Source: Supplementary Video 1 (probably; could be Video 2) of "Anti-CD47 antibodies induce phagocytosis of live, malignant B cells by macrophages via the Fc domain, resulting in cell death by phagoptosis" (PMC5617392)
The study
The authors co-culture human malignant B-cell lines with macrophages and test how antibodies against CD47, a surface protein on the B cells, affect what happens to these cells.

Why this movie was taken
It belongs to the time-lapse series in which 697 cells (a human pre-B lymphoblast leukaemia line) and macrophages derived from the human U937 line were mixed 1:1. The lymphoblasts carry JC-1, a mitochondrial dye that is red when the membrane potential is normal and shifts to green when it is lost. The macrophage nuclei are stained with Hoechst 33342 (blue in the paper; blue-green in these frames). Fluorescence is overlaid on a grey transmitted-light image. Anti-CD47 was probably present, but the file does not say so. The series was imaged every 150 s for 6 h; how much of it this file covers is not stated, and no clock or scale bar is visible in the frames supplied. Coloured arrows and arrowheads are the authors' marks; their meaning is not given. One panel.

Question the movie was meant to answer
How do lymphoblasts and macrophages interact over time, and what is the state of the lymphoblasts' mitochondrial potential before, during and after any such interaction?

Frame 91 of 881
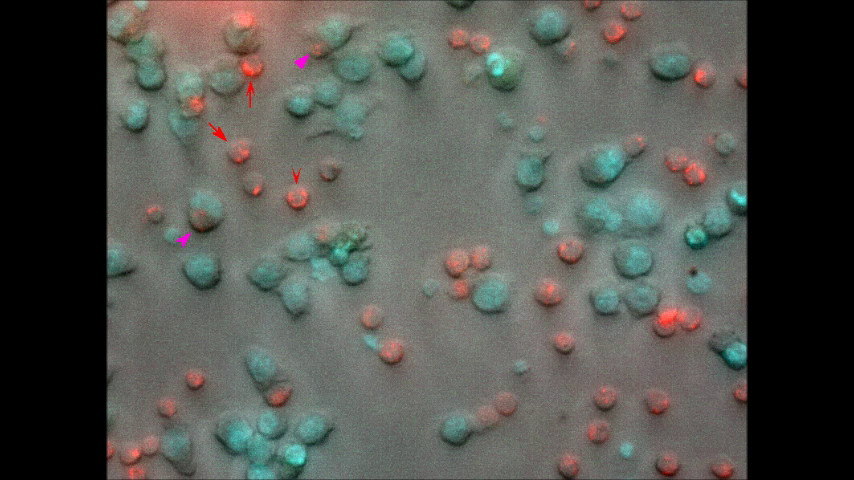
Macrophages and leukaemic lymphoblasts share this dish as potential eater and prey. The 697 lymphoblasts are the small round cells loaded with JC-1, and the U937-derived macrophages are the larger Hoechst-labelled cells, some drawn out into processes. From other work, CD47 on a target cell engages SIRPα on the macrophage, and the resulting SHP phosphatase signalling restrains myosin IIA and the cytoskeletal rearrangement that engulfment needs (PMC7520676). An anti-CD47 antibody can lift that brake, and its Fc part may also engage macrophage Fc receptors. Some such antibodies kill cells directly, so JC-1 helps ask whether lymphoblasts lose mitochondrial potential before a macrophage takes them or only afterwards. The title card supplies a colour key for living lymphoblasts, phagocytosis and death; the arrows appear to follow it, marking three lymphoblasts as living and two macrophages as phagocytosing.

Most lymphoblasts now keep polarised mitochondria: JC-1 aggregates shine as patches and crescents, as expected where a large nucleus crowds mitochondria into thin cytoplasm. Many are free, including at least two of the three marked by arrows, while others touch macrophages. Contact has already gone further at the two marked macrophages. The lower one holds a lymphoblast with weak aggregate signal within its outline, so it was probably engulfed while at least partly polarised, although one view cannot exclude overlap. A few granular bodies with monomer-like signal beside macrophages are probably depolarised, dying cells; their origin is unclear.

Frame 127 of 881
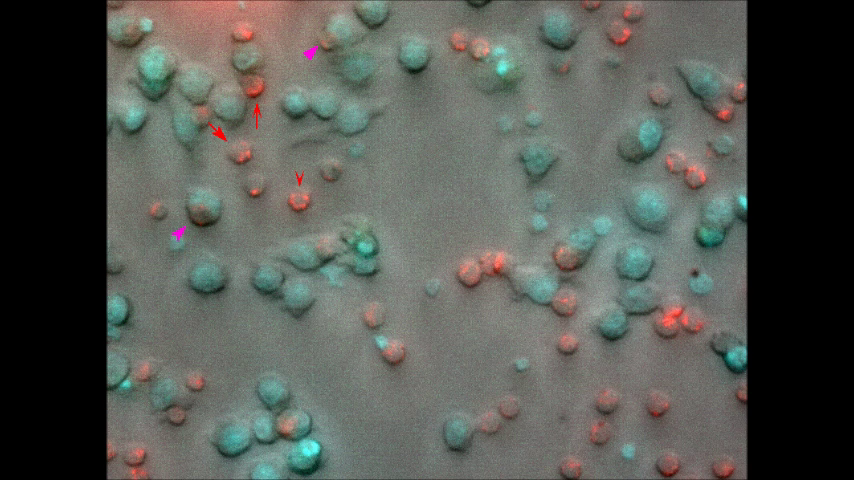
Macrophages are doing most of the searching, while many free lymphoblasts barely move. Near the right of the dish, one macrophage stretches from its large neighbour to a polarised lymphoblast, which now sits against its leading end. Another has moved between lymphoblasts, extending a process toward a small group on one side and touching a cell on the other. Actin-driven protrusion probably powers this, and adhesion or early cup formation may follow, but neither target is clearly enclosed.

Contact is also reversible: the elongated macrophage above them has separated from the lymphoblast it touched earlier. Near the uppermost arrowed lymphoblast, a macrophage has come away from one lymphoblast and now abuts the marked one.

The contacted lymphoblasts and all three arrowed cells keep JC-1 aggregates, so touch alone has not visibly depolarised them. The lower marked macrophage still holds its target, with aggregate signal persisting, which strengthens the case for internalisation while at least partly polarised, though overlap remains possible.

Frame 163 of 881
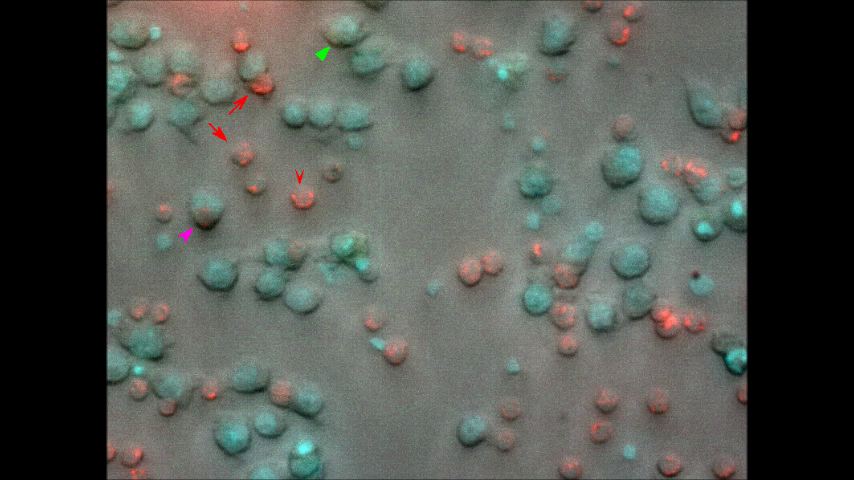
The upper marked macrophage has probably begun to compromise an ingested lymphoblast. Late in the interval, the aggregate patch at its lower edge disappears, leaving a faint rim of monomer-like signal, and the authors change their marker. Loss of mitochondrial potential after uptake fits, though defocus or signal loss inside the cell could contribute. The lower marked macrophage still holds a target with weak aggregates, so the two probably differ in when they captured or in how fast phagosomes mature.

Macrophages also keep probing. Near the right margin, one advances onto a lymphoblast pair, and the touched cell looks stretched while its aggregates stay bright. To the left, the macrophage that reached for a small group withdraws its process and rounds up. One polarised lymphoblast from that group has shifted toward it, perhaps dragged by adhesion, but remains outside. The upper arrowed lymphoblast stays pressed against its macrophage, still polarised and not clearly enclosed.

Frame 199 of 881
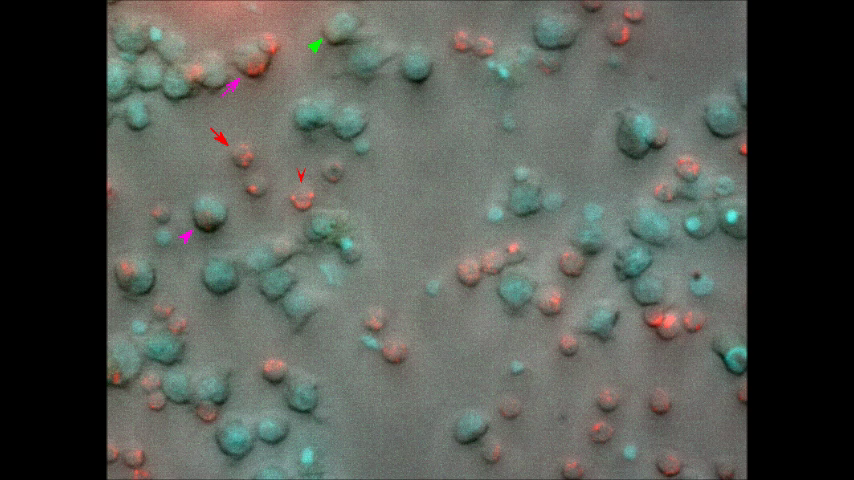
The macrophage touching the uppermost arrowed lymphoblast now appears to take it in. It first spreads over its target. By the end, the lymphoblast lies within the macrophage outline, its JC-1 aggregates still bright along the lower edge. The authors switch its arrow to the colour marking the lower macrophage with its aggregate-positive target, which supports uptake of a still-polarised cell, though overlap is possible. Actin-driven cup extension and closure is the likely mechanism. A second polarised lymphoblast now touches the same macrophage.

At the left edge, another macrophage arrives with an aggregate-positive lymphoblast within its outline, probably cargo acquired out of view. The lower marked macrophage still shows weak aggregates, so depolarisation does not follow capture at once.

Elsewhere contact stays inconclusive. A large macrophage on the right moves against a dim lymphoblast, which ends up at its side, pushed or gripped. The stretched lymphoblast near the right margin is round again, still outside and polarised, so it withstood that pull. The two free arrowed lymphoblasts also remain polarised.

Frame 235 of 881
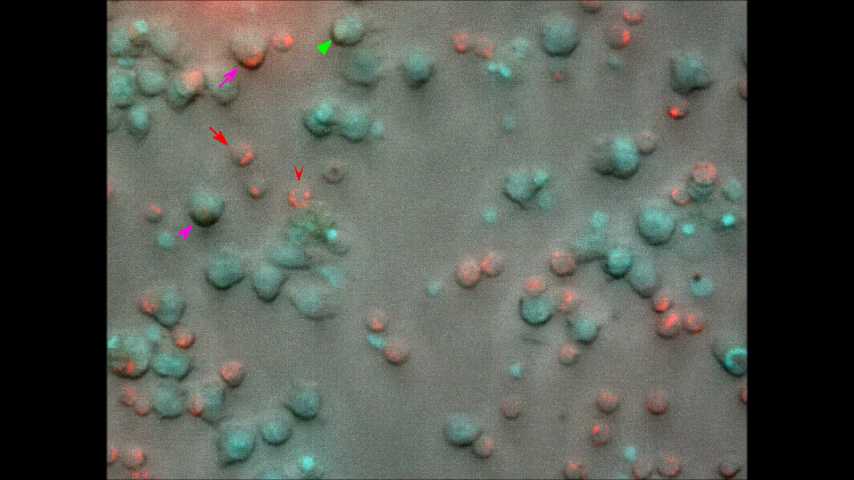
The upper arrowed macrophage keeps its prey while a second lymphoblast gets away. The bright JC-1 aggregates at its lower edge travel with it, but the other polarised cell detaches, so contact alone does not commit it to uptake. Continued aggregate signal again suggests that depolarisation follows capture only after a delay. The lower marked macrophage also retains weak aggregates.

On the right, macrophages rearrange lymphoblasts. One leaves a trio and ends up on a nearby macrophage, still polarised, while another bright cell follows a migrating macrophage inward from the margin. Adhesion or unresolved tethers may pull them, though passive drift is possible. The dim lymphoblast moves with its large macrophage yet stays outside, suggesting stable binding without engulfment.

Nearby, two Hoechst-positive cells with compact bright signal lose their outlines, probably dying macrophages with condensed chromatin, though defocus could contribute.

The arriving left-edge macrophage now has its lymphoblast beside it, so my earlier reading of internalised cargo was probably overlap. A much larger macrophage entering below it carries an aggregate patch inside its outline, a better candidate for uptake out of view.

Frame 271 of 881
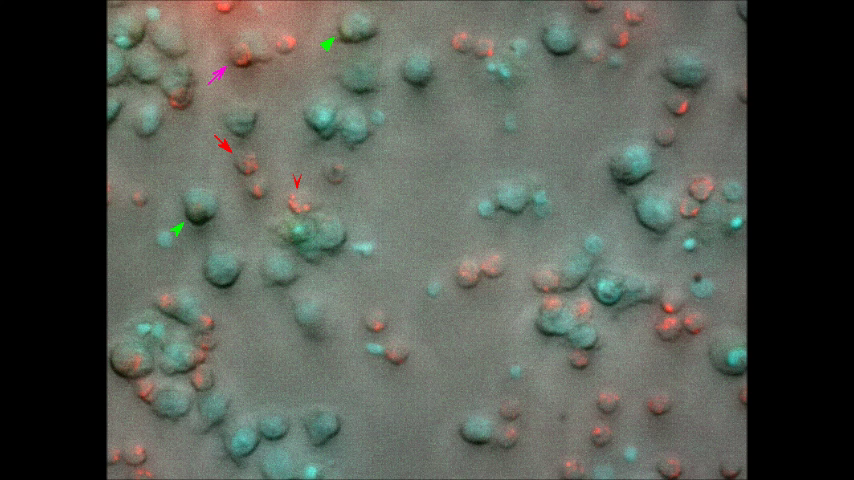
The lower marked macrophage now appears to have depolarised its captured lymphoblast. The cell's weak JC-1 aggregate signal gives way to a dim, monomer-like patch, while the authors change its arrowhead to match the upper macrophage's. Together these cases support loss of mitochondrial potential after uptake, probably as the phagosome matures, although defocus or quenching could contribute. The other captured lymphoblast, at the uppermost arrow, keeps strong aggregates. Its macrophage flattens and stretches aside, leaving the prey as a distinct round cell, so full enclosure is less certain than I suggested.

On the right, a macrophage extends a tapering process to a trio of lymphoblasts; the touched cell stays polarised and outside. The dim lymphoblast separates from its large macrophage, so that binding was reversible, not stable as I proposed.

Macrophages also crowd against the granular body beneath the arrowhead-marked lymphoblast, perhaps attracted by dying material, but the marked lymphoblast itself remains polarised.

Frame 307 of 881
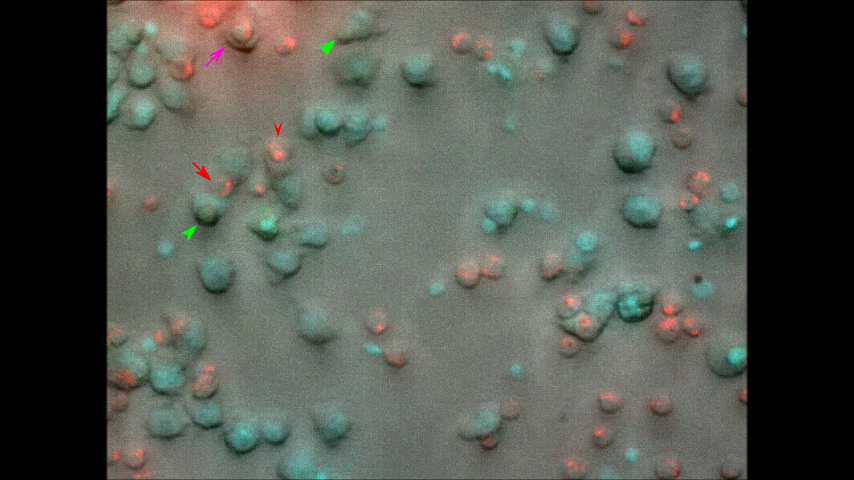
The macrophages turn from the granular body to living prey. One pulls away from it and elongates behind the arrowhead-marked lymphoblast, which moves off with it and ends within a pale margin at its front. JC-1 aggregates stay bright, so an early phagocytic cup around a polarised cell is possible, though tethering would look similar. The body still glows with monomer-like signal, so crowding did not mean clearance.

The lower arrowed lymphoblast loses its freedom too: a macrophage approaches it, and it ends up drawn into a streak between that cell and the lower marked macrophage, still polarised. The uppermost macrophage rounds up around its aggregate-positive prey, restoring the case for enclosure.

On the right, an aggregate-positive lymphoblast comes to lie within a macrophage's outline, perhaps by uptake, perhaps by overlap. Its neighbour withdraws the process from the trio, and a small round cell beside it, with compact bright Hoechst signal, slides over it. That cell's chromatin is probably condensing, an early sign of death or mitosis. The trio stays polarised.

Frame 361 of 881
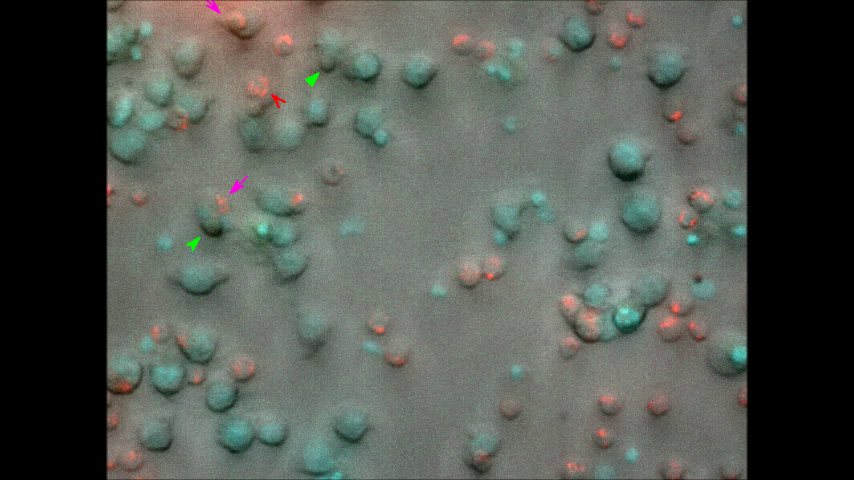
The lower marked macrophage now appears to capture a second lymphoblast while still holding the one it depolarised. It draws the arrowed cell from the streak against its upper side until the two share an outline, and the authors change the arrow to match the uppermost polarised prey. JC-1 aggregates persist, so a polarised lymphoblast and a dim one probably occupy the same macrophage. That favours a clock set by each phagosome's maturation over a state of the whole macrophage, although incomplete enclosure remains possible.

The competing macrophage leaves and reaches another aggregate-positive lymphoblast beside the granular body. The arrowhead-marked lymphoblast instead moves ahead of its pursuer, joined by a pale bridge. It stays polarised and its marker is unchanged, which favours tethering over the early cup I suggested.

On the right, the two stacked cells part. The pale macrophage that had reached for the trio looks healthy, while the other stays small and round with bright, compact Hoechst signal, so it is probably dying, though mitosis is not excluded. Adjacent lymphoblasts keep their aggregates.

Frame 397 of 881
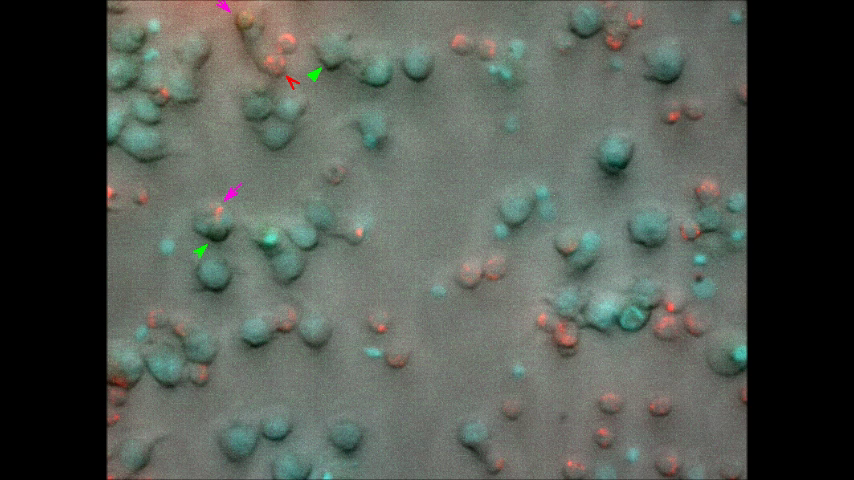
The uppermost macrophage reaches for a second target while still carrying its first. Its body draws out into a long process that ends on the arrowhead-marked lymphoblast, which has left its former pursuer and stays polarised. That escape supports a breakable tether rather than a cup. The carried prey now rounds up with a duller, more mixed JC-1 signal, perhaps early depolarisation, although the uneven background there limits this reading and the authors keep its marker.

The lower marked macrophage spreads on both sides of its second prey, whose aggregates narrow to a wedge in a cleft of the macrophage. This fits a cup closing around and squeezing a still-polarised cell, beside the dim first prey.

Elsewhere, the macrophage near the granular body trails its bright lymphoblast on a thin stalk, again contact without uptake.

On the right, the compact Hoechst signal I called dying becomes broader and ring-like, so that reading is less secure.

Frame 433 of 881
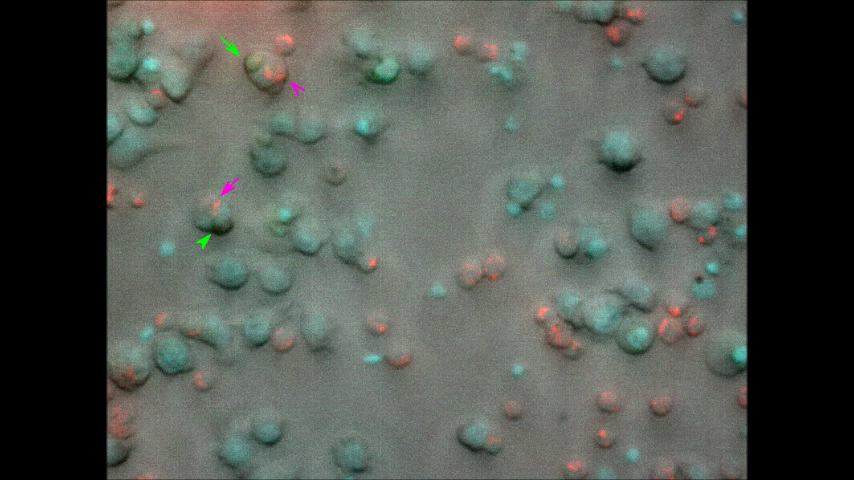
The uppermost macrophage now appears to take its second lymphoblast as the first loses mitochondrial potential. It shortens the long process, then rounds up with both prey inside one outline; actin-driven cup closure and contraction probably draw the new target in. All this takes two image steps, about five minutes if each is 150 s. The new prey keeps bright JC-1 aggregates, and its arrowhead now matches the other polarised captives. The first prey turns evenly monomer-like and its arrow changes too, which strengthens my earlier reading of early depolarisation. Two macrophages now seem to hold a dim older prey beside a polarised newer one, supporting a delay timed from each uptake, though overlap remains possible.

The lower marked macrophage still holds its second prey with a wedge of aggregates.

Near the lower edge, another macrophage retracts a tapering process and draws a lymphoblast against its body. Aggregates remain, but enclosure is not clear. Such hauling may precede uptake.

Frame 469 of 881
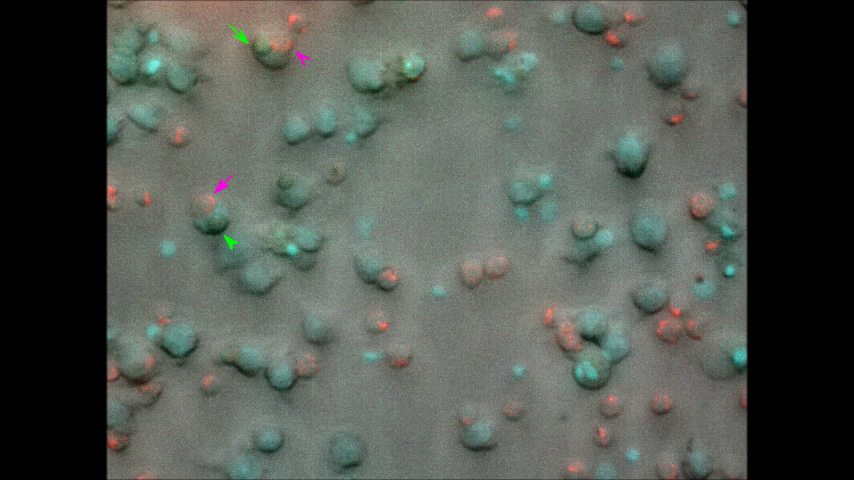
The lower marked macrophage now seems to seat its second prey more completely. The lymphoblast had been pinched to a wedge, and it relaxes into a rounder body with broader JC-1 aggregates as the macrophage becomes one compact cell around it. This fits a squeezing cup giving way to a closed compartment, with mitochondria still polarised alongside the dim first prey. Overlap or partial enclosure is not excluded.

The uppermost macrophage keeps the same contrast between its two prey: the first monomer-like, the second bright with aggregates. The newer prey briefly bulges from its side before settling back toward it, so the enclosure I described earlier may have been incomplete.

An unmarked pair joins the pattern. The macrophage that came in from the left edge with a lymphoblast has kept it at its side for over 35 minutes, assuming 150 s per image, and that cell's aggregates now fade as its signal turns monomer-like. Attachment without clear enclosure may therefore be enough, or a cup has closed unseen.

Hauling elsewhere remains inconclusive: one macrophage now lies directly against its stalked lymphoblast, and another, near the lower edge, carries its prey around its body, still polarised. Near the top, a Hoechst-bright cell turns granular beside a macrophage, probably dying.

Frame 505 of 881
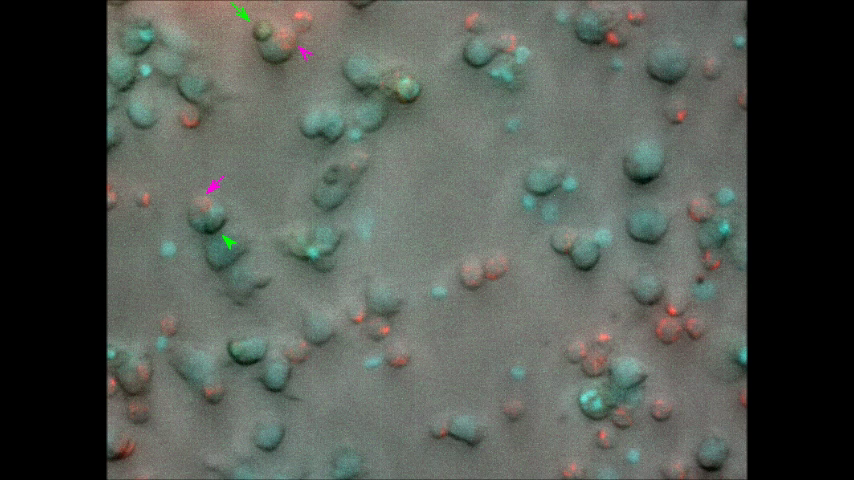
The uppermost macrophage now parts shape with its first, depolarised prey: that lymphoblast gradually emerges as a distinct round body at its side, while the second keeps JC-1 aggregates within the macrophage outline. It may be an unclosed cup, or a phagosome pushed outward as the macrophage contracts. My account of depolarisation inside a closed compartment is therefore less secure, although both cells remain attached. The lower marked macrophage stays compact around its second prey, whose aggregates look weaker but persist. Toward the lower left, the unmarked captive completes its change to a monomer-like body against its macrophage.

Another macrophage migrates toward a weakly polarised lymphoblast, carrying a dark, round inclusion, perhaps earlier cargo, and stretches until they touch.

Several contacts fail. The macrophage formerly trailing a lymphoblast separates from it, and a cluster on the right moves away from its bright neighbours; these lymphoblasts remain polarised. In that cluster, the cell with condensed chromatin now holds a few dense, separate Hoechst clumps inside a rounded body, which fits nuclear fragmentation during death, though a stalled mitosis could look alike. Near the lower edge, the macrophage elongates with its lymphoblast at one end, still outside, so hauling has not led to uptake there.

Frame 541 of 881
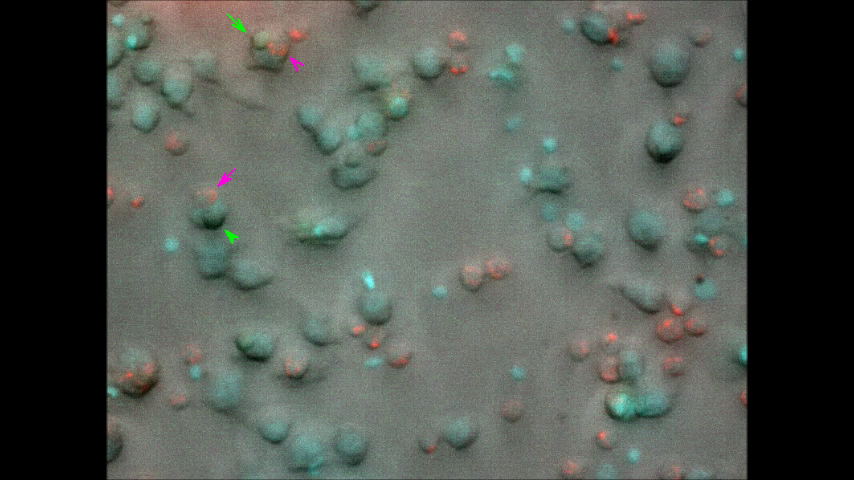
Both marked macrophages now loosen around their captives rather than sealing them deeper. The lower one recoils beneath its second prey, which bulges out as a rounder body with JC-1 aggregates still present. My earlier reading of a closed compartment is therefore weaker, and a stalled or reopened cup is plausible. The uppermost macrophage keeps its monomer-like first prey at its side and its aggregate-positive second prey against its body; the authors leave all markers unchanged.

At the left edge, the large macrophage that already carried one aggregate patch rounds up over the lymphoblast that lay below it. That cell is no longer seen outside, and several patches now lie within the macrophage outline, so it has probably added a second, still-polarised cell, though overlap is not excluded. Its first cargo has kept some aggregates for about 45 minutes or more, assuming 150 s per image, so not every captive loses them on the same schedule. Its neighbour releases a lymphoblast that first slips around to its other side.

Near the top, a macrophage migrates away and polarised lymphoblasts trail after it, probably tethered. On the right, a large macrophage reaches another polarised lymphoblast, with no enclosure yet. Contact remains common, but commitment is rare.

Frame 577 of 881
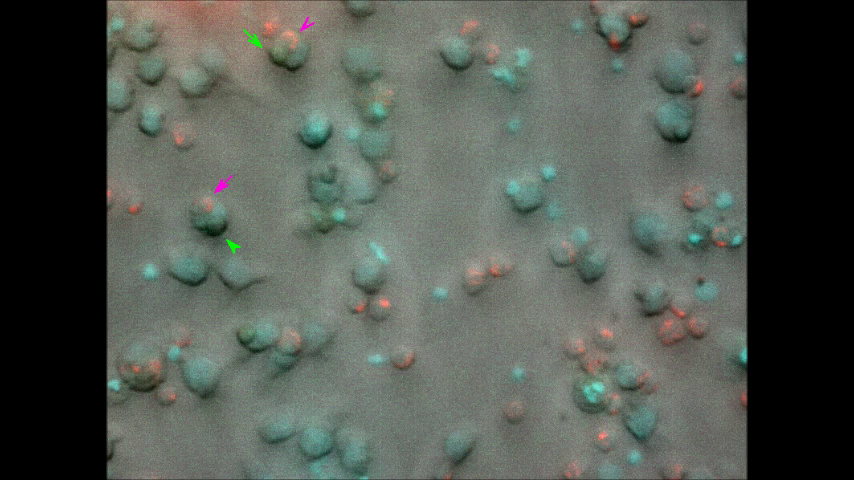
The uppermost macrophage reshapes around two attached prey in opposite mitochondrial states. It spreads to one side while the second prey's JC-1 aggregates stretch into a streak, then rounds up, leaving a bright crescent on that cell and the monomer-like first prey close against its body. Contractile remodelling of an incompletely closed cup is plausible. The lower marked macrophage pulls together again beneath its second prey, which protrudes less but stays polarised, so last interval's recoil did not lead to release.

The left-edge macrophage keeps aggregate patches within its outline, making uptake of a polarised cell more likely, although overlap remains possible.

Elsewhere, polarised lymphoblasts are held or passed on without being enclosed. One macrophage briefly seems to surround a polarised lymphoblast, which ends up at its margin. Near the lower edge, the macrophage leans after the lymphoblast it has hauled for so long and ends drawn out toward it at the limit of the view, so that hold persists. At upper right another lymphoblast passes from one macrophage's side to its neighbour's. These lymphoblasts keep their aggregates, again separating adhesion from commitment to uptake and from mitochondrial collapse.

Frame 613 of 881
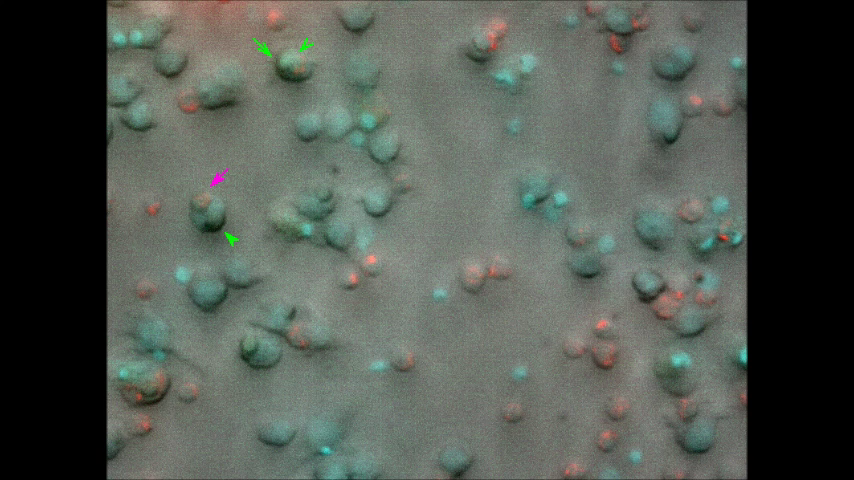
The uppermost macrophage's second prey now appears to lose mitochondrial potential, following the first. Over the last two image steps, its JC-1 aggregate crescent shrinks to a few specks, monomer-like signal fills most of the captured material, and the authors change its arrowhead to match the other depolarised prey. This comes about 27 minutes after apparent capture, assuming 150 s per image, close to the first prey's 30 or so. It supports damage after capture, probably from phagosome maturation, though incomplete closure and signal loss remain possible. The lower macrophage's second prey has been held longer yet keeps weak aggregates, so the delay varies, perhaps with how well the cup is sealed.

Between the marked pairs, two macrophages that lay stacked in one compact, Hoechst-bright profile come apart again. They were distinct neighbours only minutes earlier, so this is overlap rather than division. Toward the lower left, a polarised lymphoblast lies over a macrophage and then ends as a distinct cell between two of them, contact without uptake. Elsewhere, the macrophage with clumped chromatin moves away from several lymphoblasts, which stay polarised.

